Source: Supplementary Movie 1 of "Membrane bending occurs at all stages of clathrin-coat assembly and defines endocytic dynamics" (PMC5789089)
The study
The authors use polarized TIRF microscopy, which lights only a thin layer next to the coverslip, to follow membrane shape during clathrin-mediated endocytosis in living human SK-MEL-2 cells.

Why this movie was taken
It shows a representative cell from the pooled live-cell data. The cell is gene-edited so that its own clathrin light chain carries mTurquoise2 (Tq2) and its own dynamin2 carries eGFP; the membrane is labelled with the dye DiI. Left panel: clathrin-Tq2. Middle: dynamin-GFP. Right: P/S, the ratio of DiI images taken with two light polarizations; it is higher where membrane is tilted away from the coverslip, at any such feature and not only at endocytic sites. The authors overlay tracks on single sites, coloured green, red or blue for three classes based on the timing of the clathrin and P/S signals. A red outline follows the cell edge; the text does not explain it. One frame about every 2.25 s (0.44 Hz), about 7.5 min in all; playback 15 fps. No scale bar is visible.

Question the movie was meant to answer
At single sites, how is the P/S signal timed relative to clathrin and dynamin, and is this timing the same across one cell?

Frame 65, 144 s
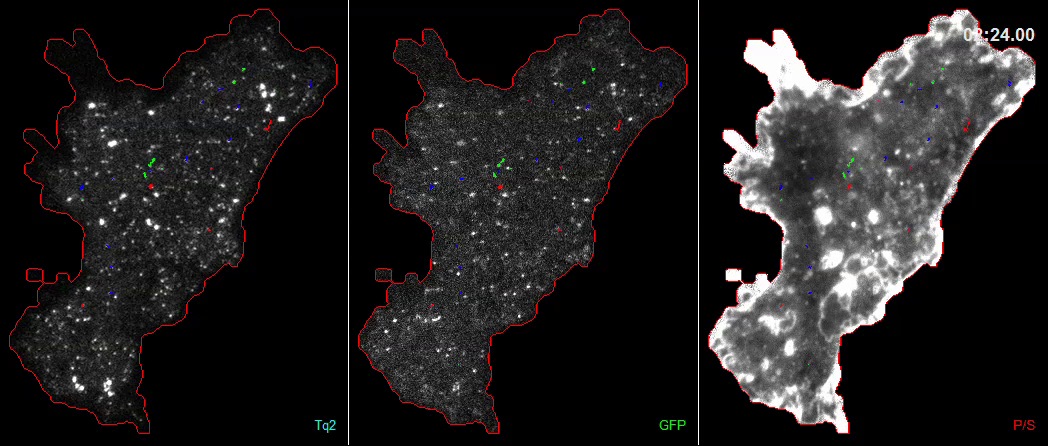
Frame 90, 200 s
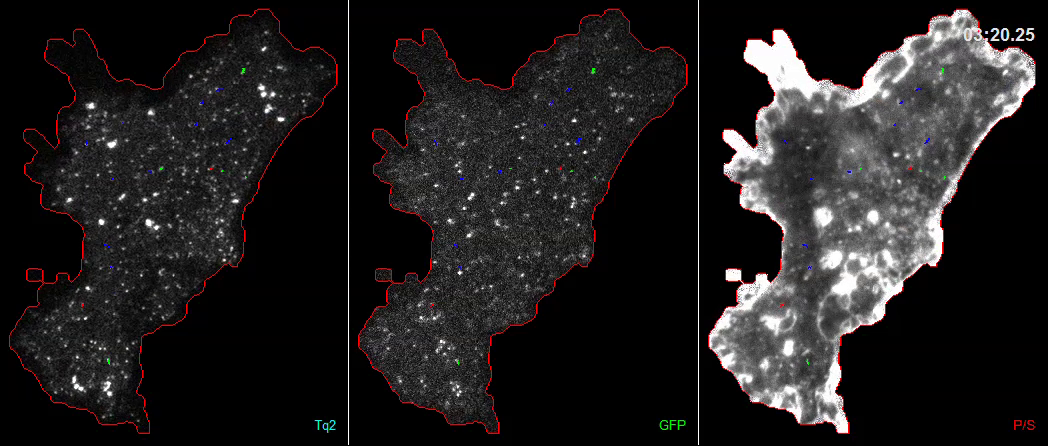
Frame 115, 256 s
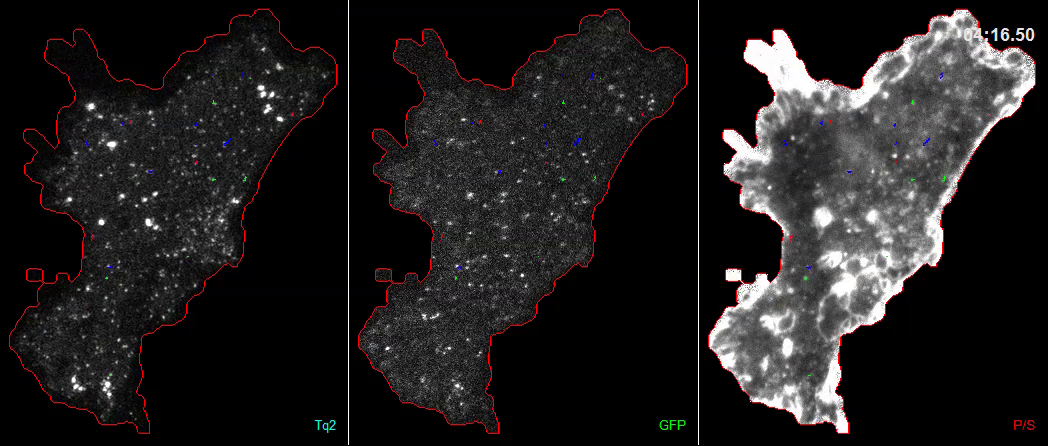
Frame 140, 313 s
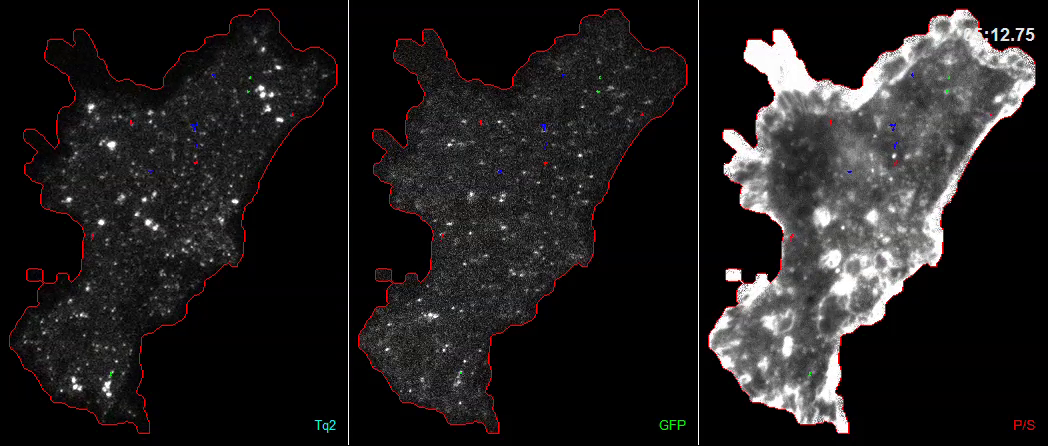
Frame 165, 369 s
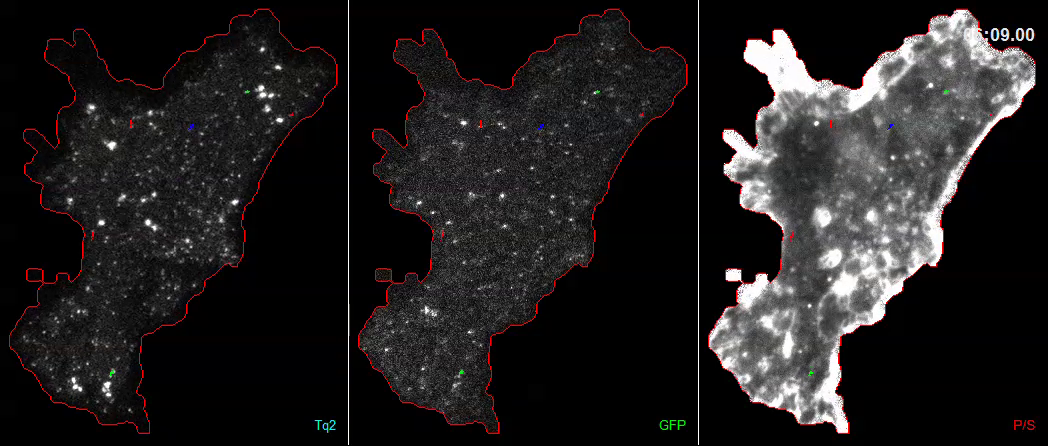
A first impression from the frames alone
Coats appear on membrane that was already tilted. Frames and notes: at the waist, tilt is present before the track and before clathrin is clear at about 267 s; dynamin2 then builds and leaves with clathrin by about 301 s. The upper-lobe track also starts over tilted membrane. Established: some adaptors and BAR proteins prefer curved membrane. Inference: pre-existing curvature may seed clathrin assembly, an order distinct from a coat bending the membrane. Residual tilt at the waist at 313 s suggests a neighbouring structure may contribute.

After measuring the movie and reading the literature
Coats appear beside long-standing membrane bumps
At two marked endocytic sites in one cell the membrane was already tilted minutes before the clathrin track began, but the tilt was still there afterwards (clearly at one site), so it more likely belongs to a lasting structure beside the pit than to a bend that started the coat.

Cells can bend membrane with a clathrin coat, but a coat might also settle where membrane is already bent. The first reader saw two class 1 sites where tilt seemed to come first and inferred seeding. Cause cannot be tested here: that needs perturbation, an adaptor marker or finer resolution.

The prior tilt is real at both named sites (2 of 2, one cell). At the waist a compact P/S spot is separable from a bright neighbour from about frame 11; the clathrin track starts at frame 91. The upper site is tilted from frame 1; its track starts at frame 126. Details fail: waist clathrin is tracked 65 s earlier than the reader saw it, dynamin's departure there is not confirmed, and clathrin was already present at the upper site before its track.

The seeding reading is not supported. A bend that becomes a vesicle should vanish with the coat, as at another class 1 site in the same lobe. At the waist the spot remains to the end, 144 s after the track, at similar strength; the upper site also remains tilted, less certainly. The simplest account, an inference, is a lasting tilted structure within the optical blur. By definition such a site is labelled class 1.

Across the cell, 4 of 26 class 1 tracks had extreme prior tilt, against 0 of 11 class 2 and 1 of 19 class 3; 10 of 12 moderately pre-tilted class 1 sites already had clathrin. Ignoring labels, 285 new clathrin appearances had chance-level median tilt 29-45 s before onset and a clear rise after it, so the measure works. Of these, 27 began on the most tilted 5% of membrane, but with immediate surroundings as control only 20 of 290 did (p=0.09). Two results limit my own account: only 10 of 24 pre-tilted appearances stayed strongly tilted after clathrin left, and coat-free tilted spots behaved similarly (33% vs 46%). I therefore claim persistence for the two sites only. Movie 2 shows tilt after clathrin, with a very short lead-in.

The source paper says no P/S preceded clathrin, raises initial topography, names adjacent curvature as the main confounder and says it was filtered out. Its live-cell figures, main and supplementary, show no such lead. Curvature before detectable clathrin is already published as STAR's 'nucleation' class, and epsin assembles clathrin on curved tubes in vitro.

Verdict: tilt before the track is confirmed but most likely belongs to a neighbouring structure. What remains is a caveat about two class 1 labels.

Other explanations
1. Standing curvature seeds clathrin (reader's inference): about 8% at these sites. For: tilt precedes clathrin by minutes; 27/285 starts on the top-5% tilted membrane with broad controls; pre-tilted events retain slightly less tilt than controls (0.32 vs 0.43 of its amplitude, 18 events, no significance test). Against: the excess falls to 20/290, p=0.09, with local controls; median at chance at -45 to -29 s; 0/11 class 2 and 1/19 class 3 tracks; tilt not consumed at the waist. Cause untested.

2. Clathrin below threshold was already there: about 20%, mainly the upper site. For: on-site clathrin at frames 115-125 and nearby at 20-40; 10/12 pre-tilted class 1 sites had pre-track clathrin. Against: at the waist no clathrin spot matches the tilt before about frame 80.

3. Spill-over from the bright patch at the waist: under 5% as sole cause. For: about 5 px away, strong early. Against: a separate punctum is fitted and outlives the fading patch.

4. Drift, misregistration, overlay or compression: under 3%. Drift at most 0.3 px, panels within about 1 px; no overlay on the sites before the tracks.

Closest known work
PMC5789089 (source, opened): same movie; names initial topography as a possible factor, reports no P/S before clathrin. Differs: two overlaid class 1 sites here do show it, most likely from neighbouring structures, a limitation the paper itself names.

PMC8976038 (STAR microscopy 2022, opened by passages): nearest known result. Defines 'nucleation', curvature before clathrin crosses threshold in live cells (72 nucleation, 46 constant-curvature, 144 flat-to-curved in the Fig. 3a legend), warning that low-level clathrin may already be there. Same: curvature before detected clathrin. Differs: de novo events near the clathrin threshold; here the tilt is older by minutes and, at the waist, outlasts the coat. What is left as new: only a caveat about two class 1 labels.

PMC4505496 (opened by passages): epsin senses curvature and assembles clathrin on preformed tubes; same order, but reconstituted membrane.

PMC9929656, PMC5856840 (abstracts only): flat assembly then bending, the opposite order. PMC4406947 (abstract only): CALM senses and drives curvature. Nanopillar studies were searched for but not returned, so not compared.

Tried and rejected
Seeding excess: significant with broad controls (27/285) but not with local ones (20/290, p=0.09), so not kept. General persistence of prior tilt: rejected, 10/24. General class 1 rule: rejected, 4/26, and most pre-tilted sites already had clathrin. Spill-over at the waist: rejected as sole cause. Drift and misregistration: too small. Dynamin leaving at the waist: not confirmed. Clathrin-to-P/S offset at the waist during the track (about 2 px): unreliable through the mask. Pixel size: noise is correlated between pixels (about 0.4), so not assumed native.

